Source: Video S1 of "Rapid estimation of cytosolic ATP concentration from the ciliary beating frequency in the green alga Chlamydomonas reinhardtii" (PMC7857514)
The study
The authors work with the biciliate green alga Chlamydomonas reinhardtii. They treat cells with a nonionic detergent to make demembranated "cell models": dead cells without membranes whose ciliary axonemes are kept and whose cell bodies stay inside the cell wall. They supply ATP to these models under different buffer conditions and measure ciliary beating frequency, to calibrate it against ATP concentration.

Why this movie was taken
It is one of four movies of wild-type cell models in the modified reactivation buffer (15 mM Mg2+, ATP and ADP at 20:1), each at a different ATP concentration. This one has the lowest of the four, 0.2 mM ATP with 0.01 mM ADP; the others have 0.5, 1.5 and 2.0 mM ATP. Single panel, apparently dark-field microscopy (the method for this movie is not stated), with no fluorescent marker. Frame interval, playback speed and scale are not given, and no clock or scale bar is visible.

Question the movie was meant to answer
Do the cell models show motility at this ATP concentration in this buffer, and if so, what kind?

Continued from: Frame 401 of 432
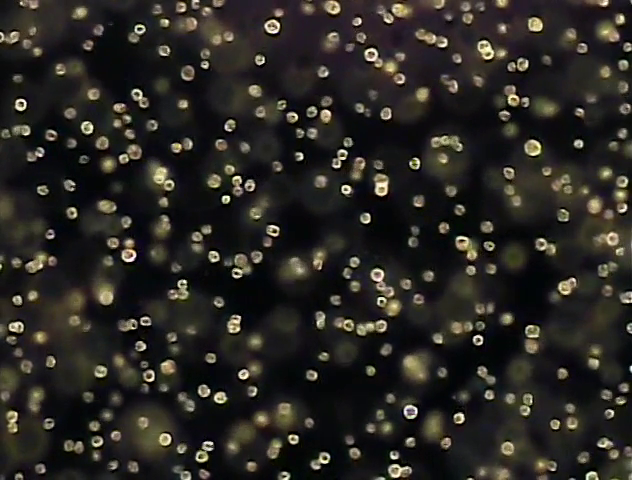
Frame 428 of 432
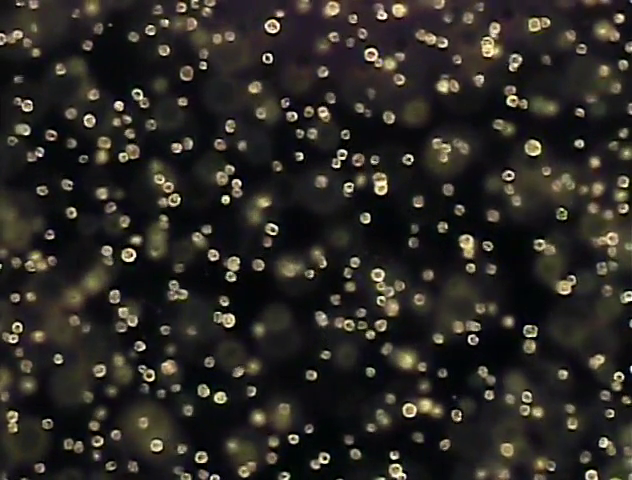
The axonemes are still propelling models at the movie's end, so 0.2 mM ATP supports slow motility throughout, often curved rather than directed. In the left-centre group, the tight circler above the nearly still pair makes about one and a half counterclockwise laps at close to its usual pace. A model farther right completes about one wider lap in the same sense. It appears to be the fast circler that turned clockwise early on, so its reversed view has lasted for many laps. Near the group's top, another emerges from overlap with two neighbours and arcs right and down, clockwise, as they stay nearly put.

The two long-distance travellers now both blur heavily, so they are probably leaving the focal plane. A smaller body turns counterclockwise from above its larger partner to its left, and both shift, so they are probably attached. Another model instead passes over or under a neighbour and continues up and left. A bright blurred form resolves into a sharp model and a more blurred one moving away, probably at different depths.

Unequal ciliary pull remains the likeliest cause of the loops. Immobile models may be stuck or damaged, and beat frequency cannot be read here.

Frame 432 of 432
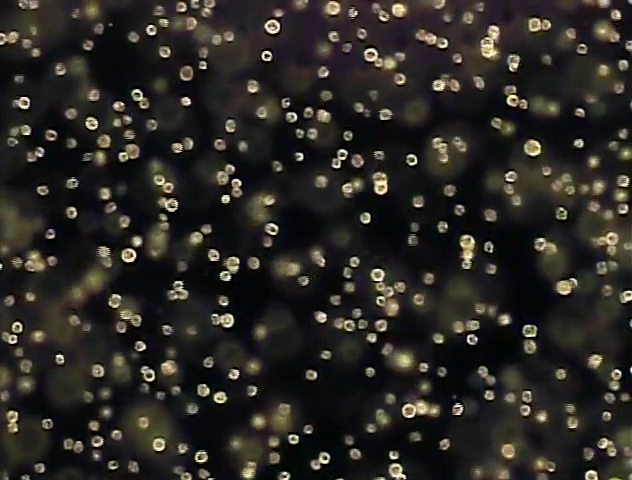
The axonemes are still driving the models when the recording stops, so 0.2 mM ATP with 0.01 mM ADP supports slow motility to the last frame. Over these few frames, one model in the left-centre group curves left and down by about half a body diameter. Another slides left beneath a larger body that stays put, and a third lower down creeps right, while a pair of bright-rimmed bodies among them does not move. Neighbours heading different ways again rule out common flow. The jagged edges on many moving models probably come from interlaced video, so they should not be read as beating cilia.

The interval is too short for a full lap and adds nothing new on pace. Overall, the movie shows a mixture of tight circling, wider arcs, modest travel and immobility. Unequal ciliary pull is probably the main cause of the circling, but linking this slow motion to a particular beat frequency would require resolving the cilia.

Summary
Detergent has removed these cells' membranes, so their axonemes must run on the supplied ATP. In such axonemes, dynein hydrolyses ATP to slide doublet microtubules, structural links convert sliding into bending, and the two cilia's combined pull moves the body. The movie has no clock, so times are frame numbers.

From the first frames, some models move along loops, arcs and shallow paths beside immobile neighbours, so common flow cannot explain their motion. In any stretch of about 30 frames, roughly a third of the followed bodies clearly move and another third or more stay put. Circling dominates: loops are typically about one body diameter across and take about 28 frames, with most between 20 and 55. One tight circler laps every 16 frames or so from start to finish. Many loops drift slowly, tracing coils. Others travel farther or change focus (180, 369, 401). The circlers' turning rate stays within a few per cent to the end, so there is no sign of ATP exhaustion. Unequal ciliary pull probably causes many loops, but the cilia are never resolved.

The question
Yes, many models are motile at 0.2 mM ATP. The motility is slow: tight circling, wider arcs and modest net travel, with some models immobile throughout. Frames 86, 158 and 282 show circling best; 180, 369 and 401 show translation and movement between depths; 432 confirms motion at the end. Ciliary beating is inferred, since neither beat frequency nor waveform is visible. Some circlers could be pivoting on a stuck cilium, although those whose loops drift or tilt fit free swimming better. In the companion movies, moving models are faster per frame at 0.5 mM ATP and nearly twice as fast at 1.5 mM, with more long paths, as expected if ATP limits the motors here. That comparison assumes the same frame rate, and without an ATP-free control, neither ATP dependence nor a threshold is shown.

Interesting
1. Apparent turning sense is not fixed. Most clear circlers keep theirs, with counterclockwise outnumbering clockwise by nearly two to one. In at least five, the loop narrows to a line and reopens the other way while its size holds. One changes around frame 140, another around 245, and a third model brightens and dims once per lap. This fits tilted orbits, or short-pitched helices, slowly changing their angle to the viewer, rather than a change in the cilia. I am fairly confident of the reversals, less so of the cause. Demembranated models of a one-ciliated mutant also turn mostly counterclockwise (PMC12053360), but its viewing geometry may differ. Three-dimensional tracking with the eyespot marked would test this, and controlled calcium would show what the two cilia contribute.

2. Mobile and immobile models share one buffer. Immobility could mean adhesion, damaged axonemes or beating too weak to move the body. The difference is clear; its cause is not. Passivated glass, direct ciliary imaging and adding more ATP would test this.

3. One larger–smaller pair stays together for the whole movie and turns counterclockwise, about once per 185 frames until about frame 377. It passes through overlap and briefly opens a narrow gap around frames 339–351, so a flexible link is likelier than rigid adhesion. Other touching bodies separate or pass at different depths. I am moderately confident that this pair is attached. Gentle flow and imaging of the cilia would show what joins the two and which one drives the rotation.

